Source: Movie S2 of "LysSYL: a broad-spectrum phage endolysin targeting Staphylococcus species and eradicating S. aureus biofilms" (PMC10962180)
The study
The authors isolate a bacteriophage, SYL, that infects methicillin-resistant Staphylococcus aureus, produce its endolysin LysSYL (an enzyme predicted to cut bacterial cell-wall peptidoglycan) as a recombinant protein, and test what it does to bacteria in culture, in biofilms and in infected mice.

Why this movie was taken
It is the buffer-only control (phosphate buffered saline, PBS, no endolysin) for a companion movie of bacteria given LysSYL. The bacteria are S. aureus strain USA300, filmed live by confocal laser scanning microscopy (Zeiss LSM880). Red is propidium iodide, which stains bacteria with damaged membranes and is used as the dead-cell marker. The grey background appears to be a transmitted-light image; this is not stated. The live/dead kit also contains the green dye SYTO9, but no green is evident in the first and last frames. Single panel, 720 by 720 pixels, 101 frames. Frame interval, total duration and scale are not given, and no clock or scale bar is printed.

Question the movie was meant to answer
In buffer alone, does propidium iodide staining of the bacteria change over the recording, and if so, how much and where?

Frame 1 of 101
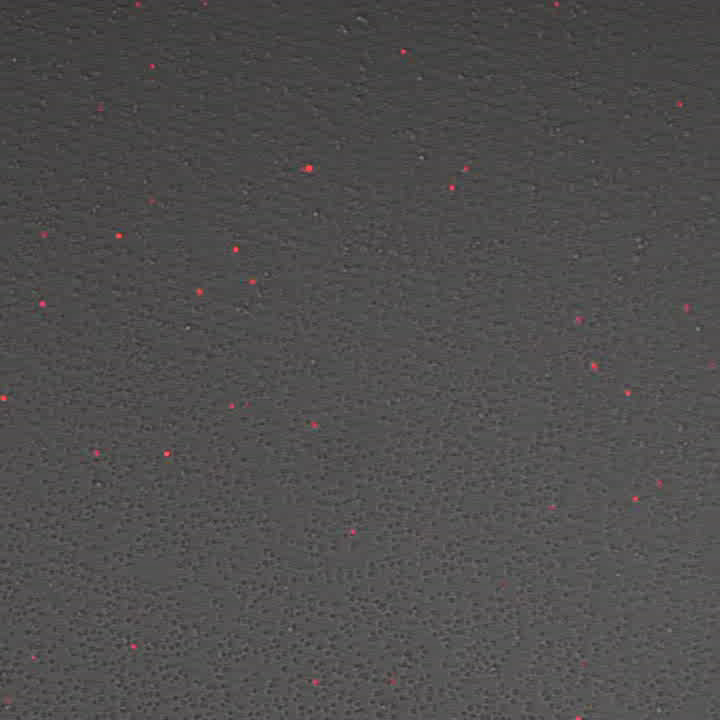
Each Staphylococcus aureus USA300 coccus is a turgid cell whose thin membrane, which keeps ions and metabolites in, is braced by a thick, cross-linked peptidoglycan wall. An intact membrane excludes propidium iodide. Once it is breached, the dye enters, binds nucleic acid and fluoresces strongly, so the signal reports lost membrane integrity. An endolysin given from outside is expected to cut the peptidoglycan, after which turgor could burst the unsupported membrane. Here the cells have only PBS, which should impose no such attack but supplies no carbon source for growth. The control therefore asks how much membrane failure arises from buffer, dye and illumination alone.

At the start, the population is dense and overwhelmingly propidium-negative: the cocci form a crowded layer, clearest where focus is best, and only about forty stained spots stand among what are probably thousands of cells. Those spots are mostly the size of single cells or pairs and are scattered without a cluster or front, as expected if isolated cells were damaged during culture or handling. Their brightness varies, which could reflect dye uptake, DNA content or focal depth. With no SYTO9 signal evident, the unstained cells can be called dye-excluding, but their viability is inferred.

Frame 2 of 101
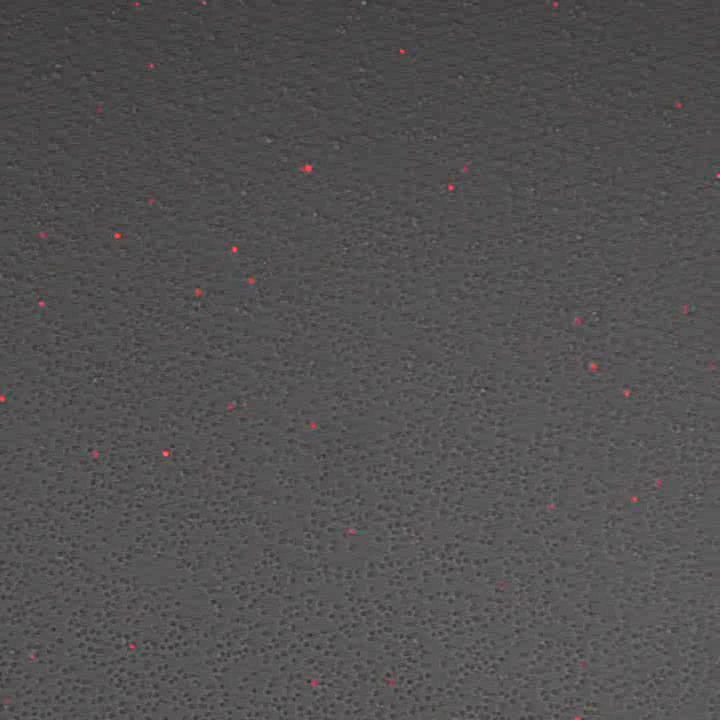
The membranes of the population are holding: practically every coccus that excluded propidium iodide still does, and the roughly forty stained cells are the same ones as before. They keep their spacing while shifting together by a fraction of a cell width, so they are probably resting on the surface, with the sample or stage drifting slightly. S. aureus has no flagella, so this is not swimming.

One stained cell is newly visible at the very margin of the field, on the side from which everything is drifting. It could have been carried into view already stained, or be a loose cell briefly in focus, so it should not be counted as a new death from a single frame. A few spots dim slightly, which fits small focus changes better than dye loss, since propidium stays bound to nucleic acid in a permeabilised cell.

Small refractile specks among the unstained cells do change position, perhaps loosely settled cocci jostled by Brownian motion. So far, buffer and illumination have caused no detectable new membrane failure.

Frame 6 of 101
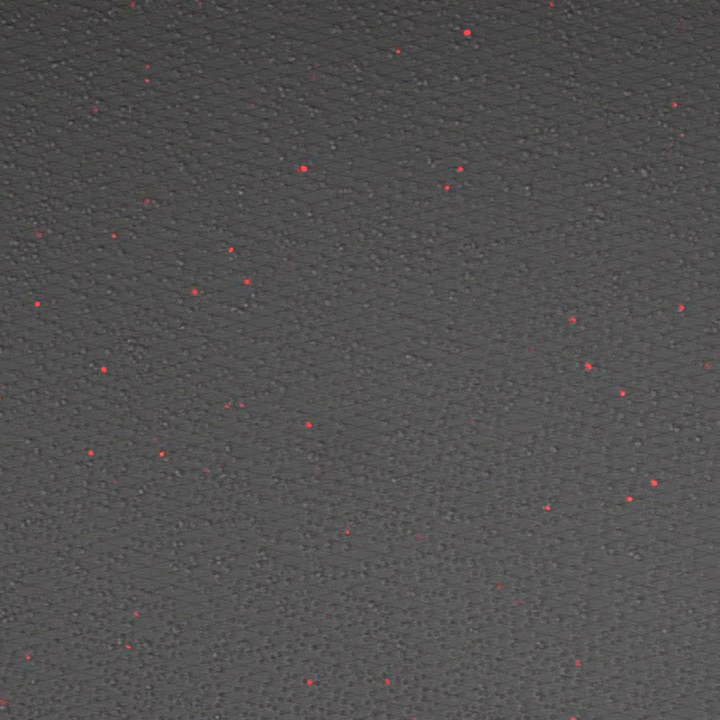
The population is still overwhelmingly dye-excluding, but propidium now marks several more cells, and I would not yet read all of them as fresh membrane failures. Two bright single-cell signals, one near the top margin and one in the left half, appear abruptly between frames 3 and 4. At that same step the cocci change from dark dots to relief-like grains, and several long-stained cells brighten while others dim, as a focal shift would produce. One cell beside an already stained neighbour was faintly visible before it brightened.

A different course shows in the lower left, where a coccus with almost no signal in frame 3 brightens at each of the next three frames. The focal shift may start that rise, but its continuation fits dye seeping into one cell through a slowly failing membrane.

The other additions are scattered singly and many are very faint, so cells entering the focal plane or dead cells settling from suspension are likely sources. The margin cell from my last note has vanished although drift should have carried it inward, so it was probably loose or briefly in focus. Nothing suggests a spreading lytic event.

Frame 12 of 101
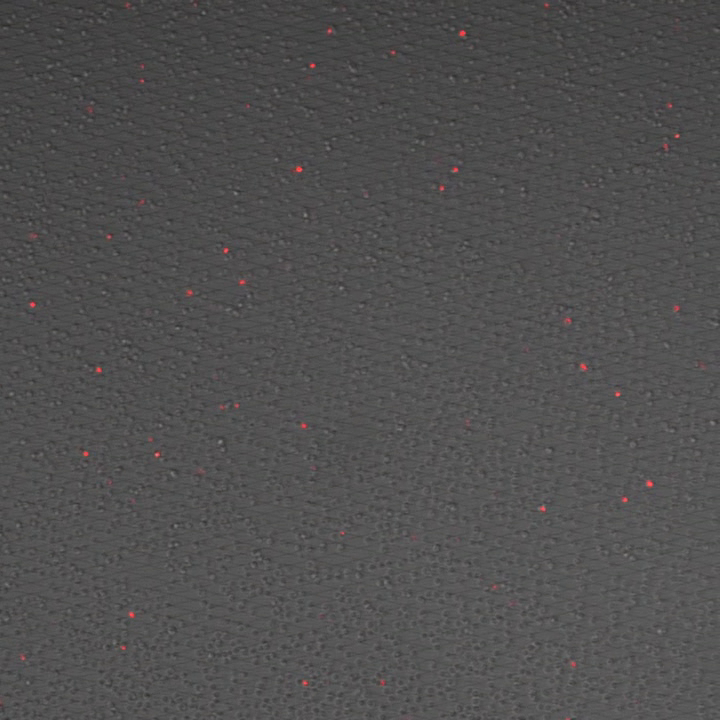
Membrane integrity is still holding across nearly the whole population, but a few single cocci now become propidium-positive. Near the right margin, a coccus that was faintly stained turns bright in the first frame of the interval, and a weaker neighbour a couple of cell widths away lights up in that same frame. Near the top, one bright cell appears at frame 9 and stays lit, and a second appears close by only in frame 12.

The lower-left cell that had begun to brighten keeps gaining signal through the interval, reaching nearly twice its starting level while most long-stained cells hold steady. That slow, continuous rise in one place is what dye leaking through a partly failed membrane would give, and it is hard to explain by one focal shift or by a cell dropping onto the layer.

For the others, which brighten within a frame or two, fresh propidium entry is plausible, with light exposure, dye or earlier damage as possible causes, although stained cells settling onto the layer would look much the same. The right-margin pair could be two related cells failing together or one loose pair arriving. Neighbouring cocci remain dye-excluding, so nothing indicates spreading lysis, and the shared slow drift continues.

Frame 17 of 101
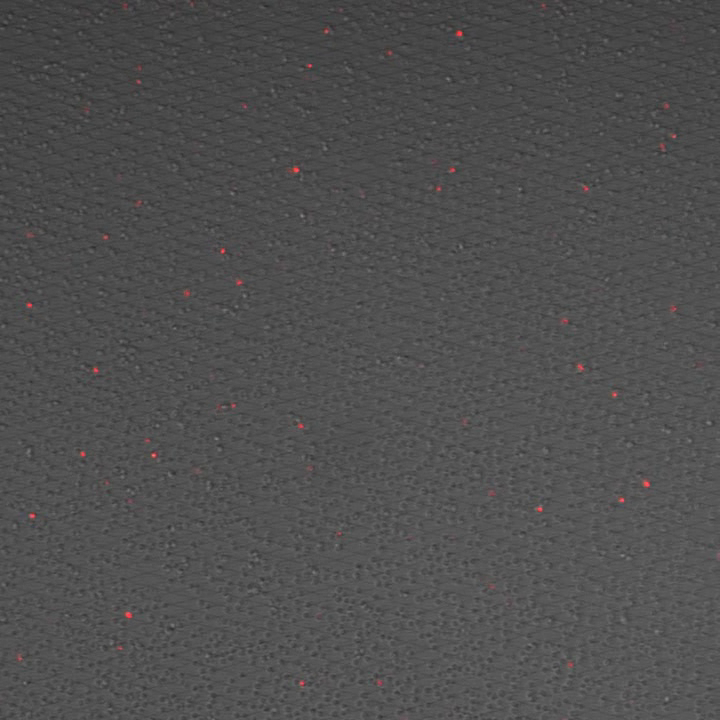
The population still keeps propidium out almost everywhere, with two more isolated cocci becoming clearly positive. One, toward the upper right, appears at frame 16 and is still lit in frame 17; the other, near the left margin, is absent through frame 16 and fully bright in frame 17. Nearby long-stained cells hold roughly steady, so a shared focal shift does not readily explain either.

If these are membrane failures, each envelope opened enough for the dye to reach the nucleic acid within about one frame interval, rather than leaking slowly. A dead coccus settling from above would look just as sudden, and the second signal needs to persist before it can be counted.

The pair near the right margin and the cells near the top remain stained and drift with the layer, as expected of settled, permeabilised cells, although some have dimmed. The new positives lie far apart among dye-excluding neighbours, which fits sporadic single-cell damage or arrival rather than population-wide lysis.

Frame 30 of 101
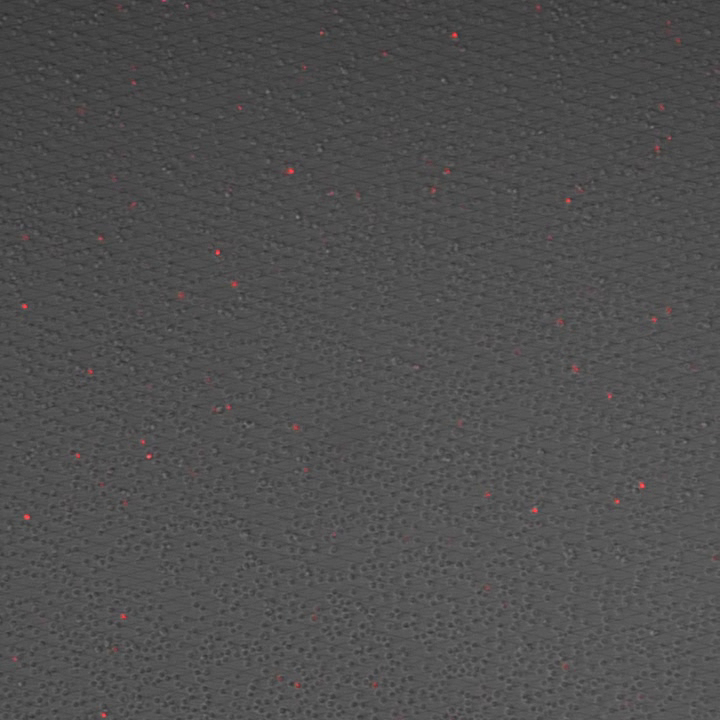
Almost every coccus still keeps propidium out, while isolated cells continue to turn positive one at a time. One appears beside a long-stained cell near the right margin by frame 19, another toward the upper right between frames 23 and 26, and a third at the lower margin by frame 28. All three are still stained in frame 30. Focus alone poorly explains the upper-right cell: it was absent in frame 23 but remains bright in frame 30, when the layer has a similar out-of-focus look. Sudden membrane failure is plausible, but a dead cell settling remains possible.

The left-margin positive from my last note persists, so it can be counted. Many older signals dim together in frames 23 and 30 and partly recover between, which points to focus rather than repair. Another stained cell at the upper edge was probably carried in by drift. The scatter still fits independent, low-rate damage or arrival, without spreading lysis.

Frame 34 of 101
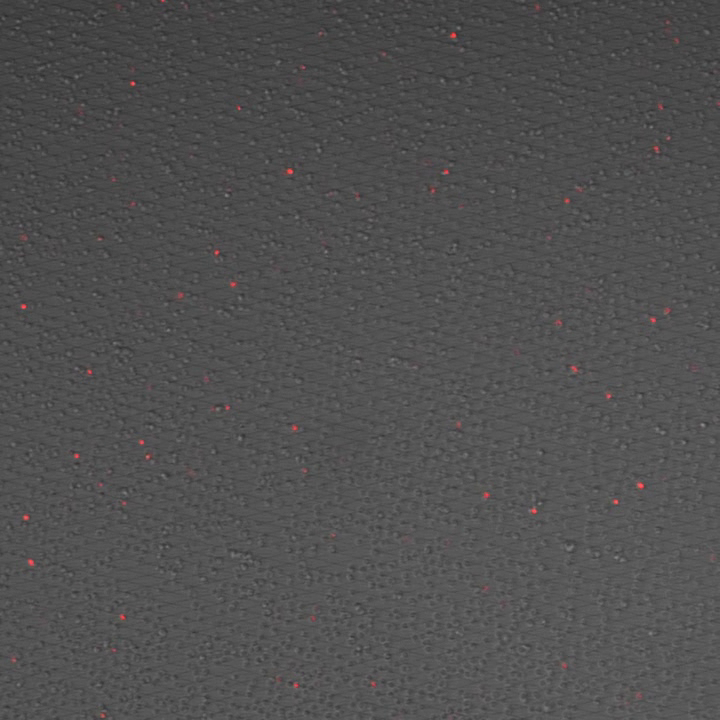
The population still excludes propidium almost everywhere, but one coccus near the left margin becomes newly positive. It is undetectable through frame 32, weak in frame 33 and bright in frame 34. The layer and neighbouring stained cells look nearly the same in those last two frames, so focus alone is a poor explanation. The signal also brightens in place, which favours dye entering a settled cell whose membrane has opened, with more propidium reaching nucleic acid over about two frames. A dead cell completing its descent remains possible, and persistence still has to be checked.

A second cell, near the upper left, was already faint in frame 30 and brightens sharply at frame 32, then stays bright. The layer turns from dark dots to relief-like grains at that same step, so focus may contribute and I would not count this as a new failure. A faint positive at the right edge probably drifted in. Surrounding cocci show no spreading damage.

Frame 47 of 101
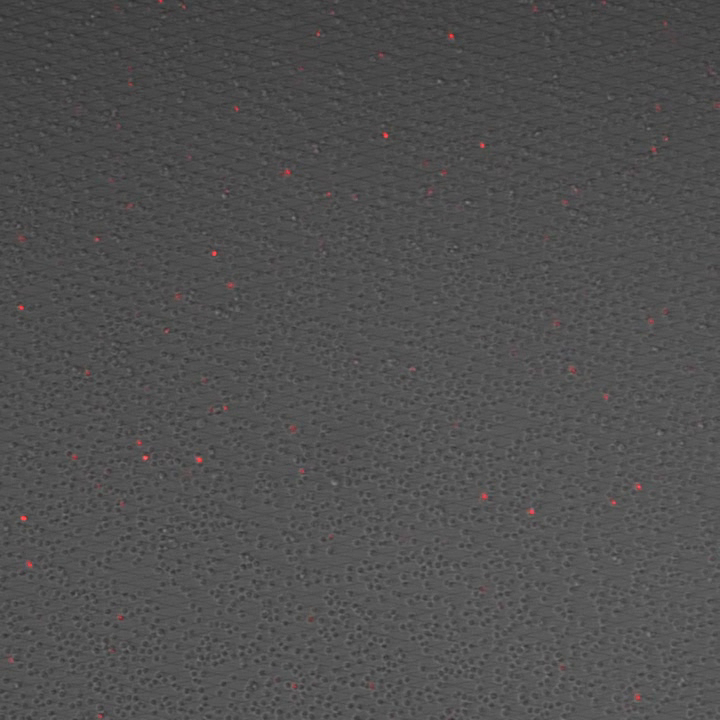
The cocci still hold propidium out almost everywhere, yet scattered single cells keep losing that barrier. One in the upper middle is bright by frame 36, a second beyond it appears between frames 41 and 43, and a third in the left half between frames 45 and 47. The first two stay lit. A faint cell near the lower right margin also brightens by frame 43.

Over the same interval many long-stained cells dim as the layer changes from relief-like grains to dark dots, so focus is shifting, perhaps with some bleaching. The new cells appear abruptly against that trend, which favours fresh dye entry through failed membranes, although stained cells settling from above could do the same. The third still has to persist.

The left-margin cell from my last note remains stained, while the upper-left one fades, supporting the focus reading. The crowded layer shows no clearing and new positives lie far apart, so damage still looks independent and rare.

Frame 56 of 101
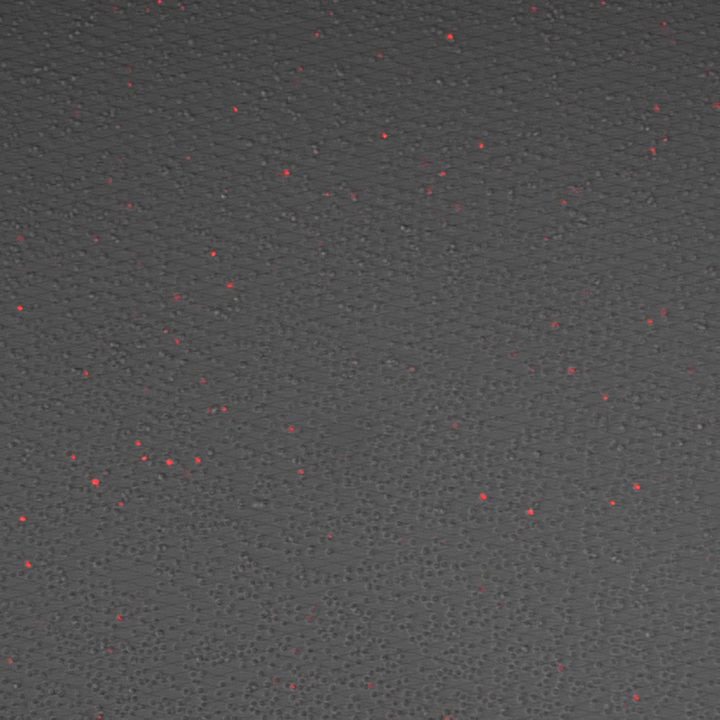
A few more cocci turn propidium-positive while the layer around them stays dye-excluding. The clearest sequence is in the left half, where a barely stained site brightens from about frame 50 and is intense by frame 53. This gradual rise fits dye entering a coccus, or the partner of a faintly stained one, through a failing membrane, although the layer also shifts from dark dots to relief-like grains early in that rise. A second bright cell appears nearby between frames 53 and 55 and persists, while focus looks steady, so sudden permeabilisation or a dead cell settling explains it better. A third, weaker positive emerges higher in the left half by frame 53.

The bright cells in the left half from my last note remain stained but dimmer, even as many older signals recover with focus. Bleaching or nucleic-acid loss is possible. The new pair sits in a loose group of positives, but unstained cocci remain between them, so spreading damage is not established.

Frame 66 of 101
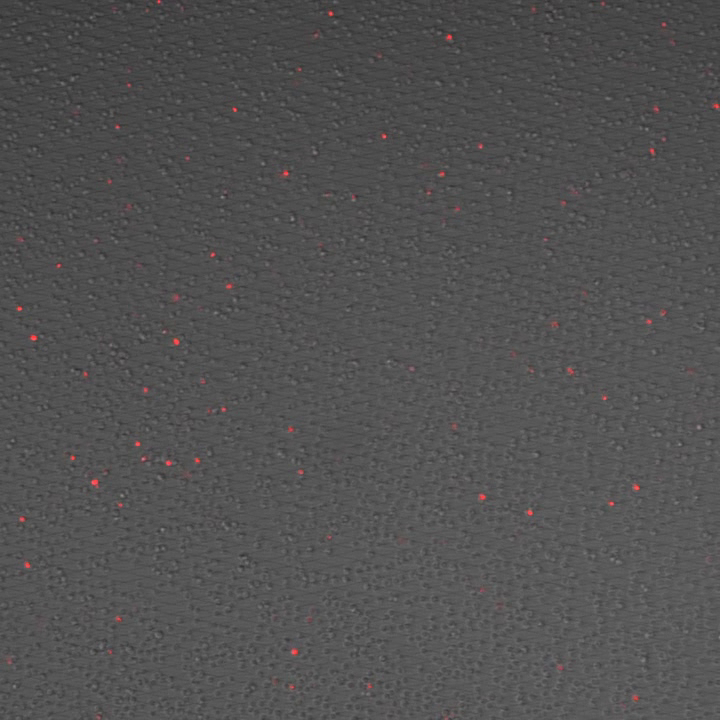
The layer still excludes propidium almost everywhere, but several cells turn positive close together in time, and all the clear ones lie in the left half. By frame 58, two weakly stained sites there brighten, a cell near the left margin appears, and an intense signal arises at or beside a faint one near the bottom; a weaker one in the upper left follows at frame 59. The layer passes from dark dots to relief-like grains over these frames, so focus may contribute, but the main change comes at 58 to 59, after the first two had brightened, and most long-stained cells do not brighten comparably. Some fresh dye entry is likely.

The strongest new case is a coccus near the left margin, undetectable through frame 62 and bright from 63 to 66 without a comparable focus change. It fits abrupt membrane failure, or a dead cell settling. A faint site near the top brightens in a single step at 62.

The loose group from my last note recruits no obvious ring of stained neighbours, and one member dims, which weakens the case for local spread. So short a run does not by itself show that membranes are failing faster. The left-sided bias could reflect uneven focus, illumination or cell condition, or chance.

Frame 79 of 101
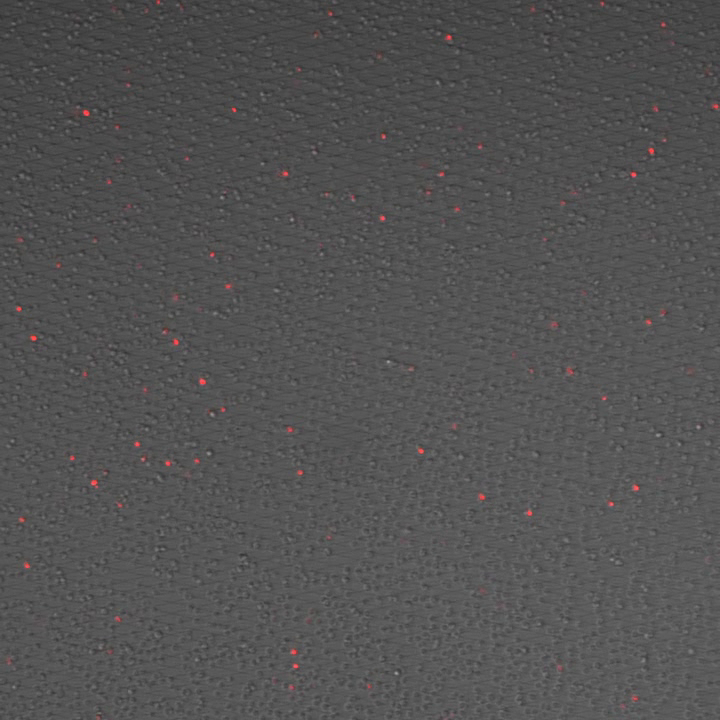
The layer remains overwhelmingly dye-excluding, and single cocci keep becoming propidium-positive at much the same low pace, about one every two frames. One near the upper left, beside a faintly stained site that stays faint, is bright by frame 68; others appear in the upper middle by frame 70 and near the centre by frame 72. All three stay lit. The centre cell persists at full strength while the layer shifts to dark dots and many older signals dim, so focus explains it poorly; the upper-middle one dims and recovers with focus but does not vanish.

The clearest sequence is in the left half: a coccus weakly stained through frame 75 is intense at 76 and still bright at 79. A partly leaky membrane may have opened fully, or an adjoining partner may have failed. Near the bottom, a second positive joins an earlier one at 76; one close pair does not establish spread. Another, at the upper right, appears only in frame 79 and must persist.

New positives in this interval span the field, which weakens the left-sided bias I noted without excluding it. Sporadic failure still fits best, perhaps with light or dye stress, though settling dead cells remain possible.

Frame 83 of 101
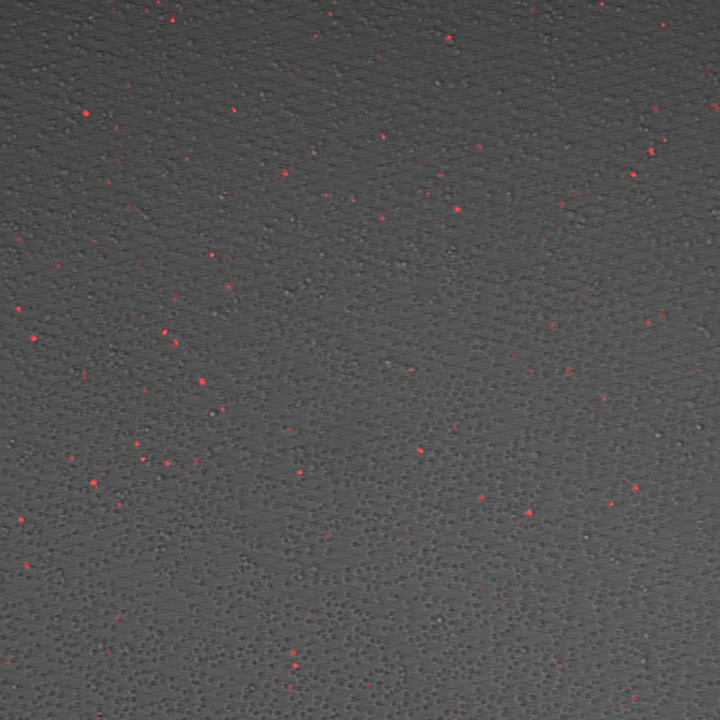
Three more cocci turn propidium-positive within four frames, while nearly all the others still exclude the dye. One near the top margin, in the left half, is undetectable in frame 79, bright in frame 80 and still lit in 83, which fits abrupt membrane failure or a dead cell settling. In the left half, a faint site beside a stained neighbour brightens at frame 81 and stays intense. A third, weak site just above the centre brightens only in frame 83 and still has to persist. At the two faint sites, a partly leaky membrane may have opened further or an adjoining partner may have failed.

The layer is meanwhile turning from relief-like grains to dark dots and many older signals are dimming, so a shared focus shift poorly explains these gains. The upper-right and bottom positives from my last note remain stained. The new cells lie far apart, the crowded layer shows no clearing, and damage still looks sporadic.

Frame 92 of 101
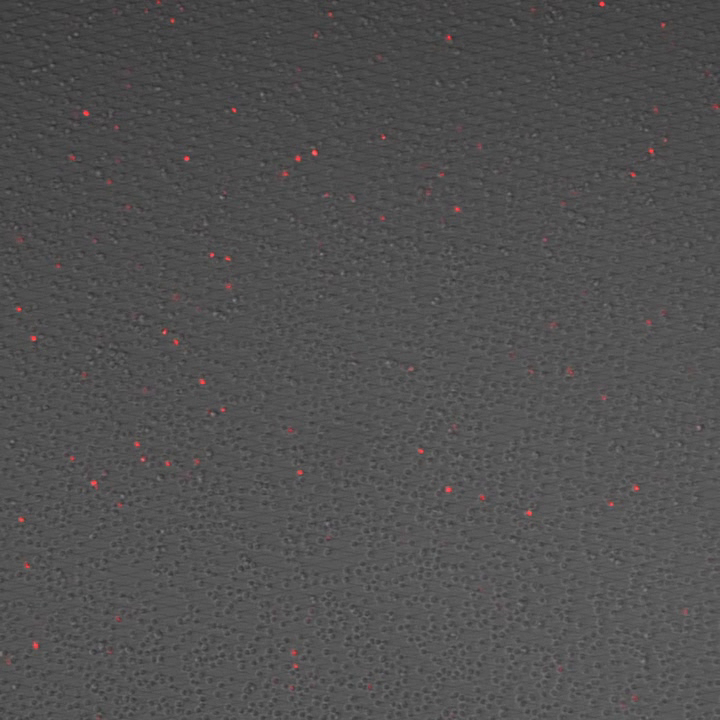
The membrane barrier still holds across nearly the whole layer, but several individual failures now fall close together. One coccus turns propidium-positive beside an older positive in the left half by frame 85, and another appears below the centre by frame 89. Between frames 89 and 91 at least five more sites brighten, mostly in the left half, while long-stained neighbours stay level or dim, so a shared focus shift explains them poorly.

The most informative is a refractile body in the upper left-centre. It sits in place, barely stained, from frame 83, takes up dye at 91 and is bright at 92. Because the same body is there throughout, a settled cell admitting dye in place is strongly favoured over a dead cell arriving. A second cell close by stains one frame earlier, but dye-excluding cocci remain around them, so spread is unproven.

A run this dense is within what independent failures at the movie's average pace would produce now and then, so it need not mean that stress has passed a threshold. Accumulating light, dye or starvation stress remains possible. The latest positives must still persist.

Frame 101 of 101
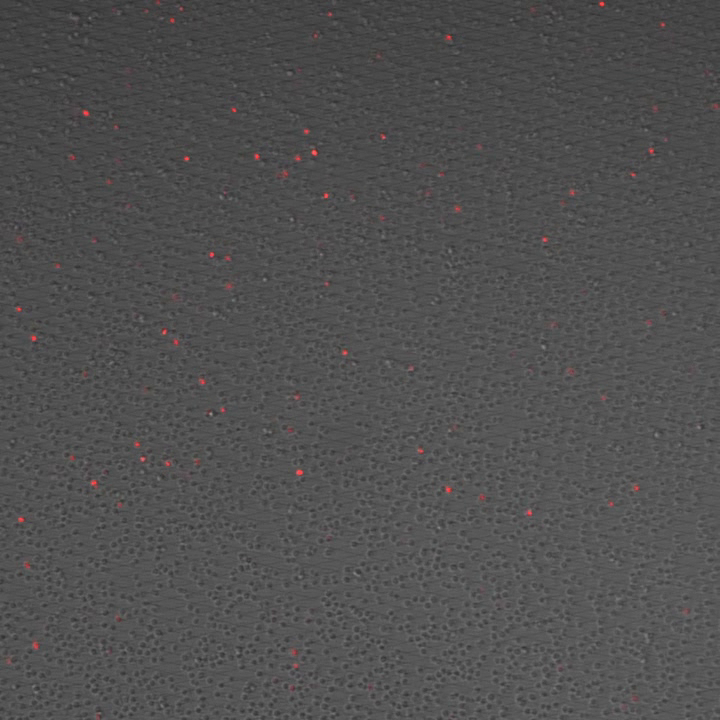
By the end, the membrane barrier still holds in nearly every coccus, while sporadic failures keep coming. A faint site right of centre brightens at frame 93 and another in the upper left-centre at 94. One coccus near the centre goes from undetectable at 94 to weak at 95 and intense at 96, consistent with dye entering through an opening membrane. Another in the upper left-centre appears by 97. All four stay lit while many older signals dim and the layer shifts toward dark dots, so focus explains them poorly. Three more, visible only in frame 101, cannot be tested for persistence.

Across the movie, stained spots have roughly doubled, from about forty to about ninety, or from about 1% to 2% of some 4,600 cocci. Many early-stained cells have meanwhile faded, so the net count understates the roughly fifty clear onsets. These came at a fairly even pace, shifting toward the left half after mid-movie, and the layer shows no clearing or lytic front. Many onset sites held a cell-like body beforehand, which favours failure in place over dead cells settling. Buffer is therefore not a zero-damage baseline; light, dye, starvation or the cocci's own wall-cutting autolysins could each contribute, and nothing here separates them.

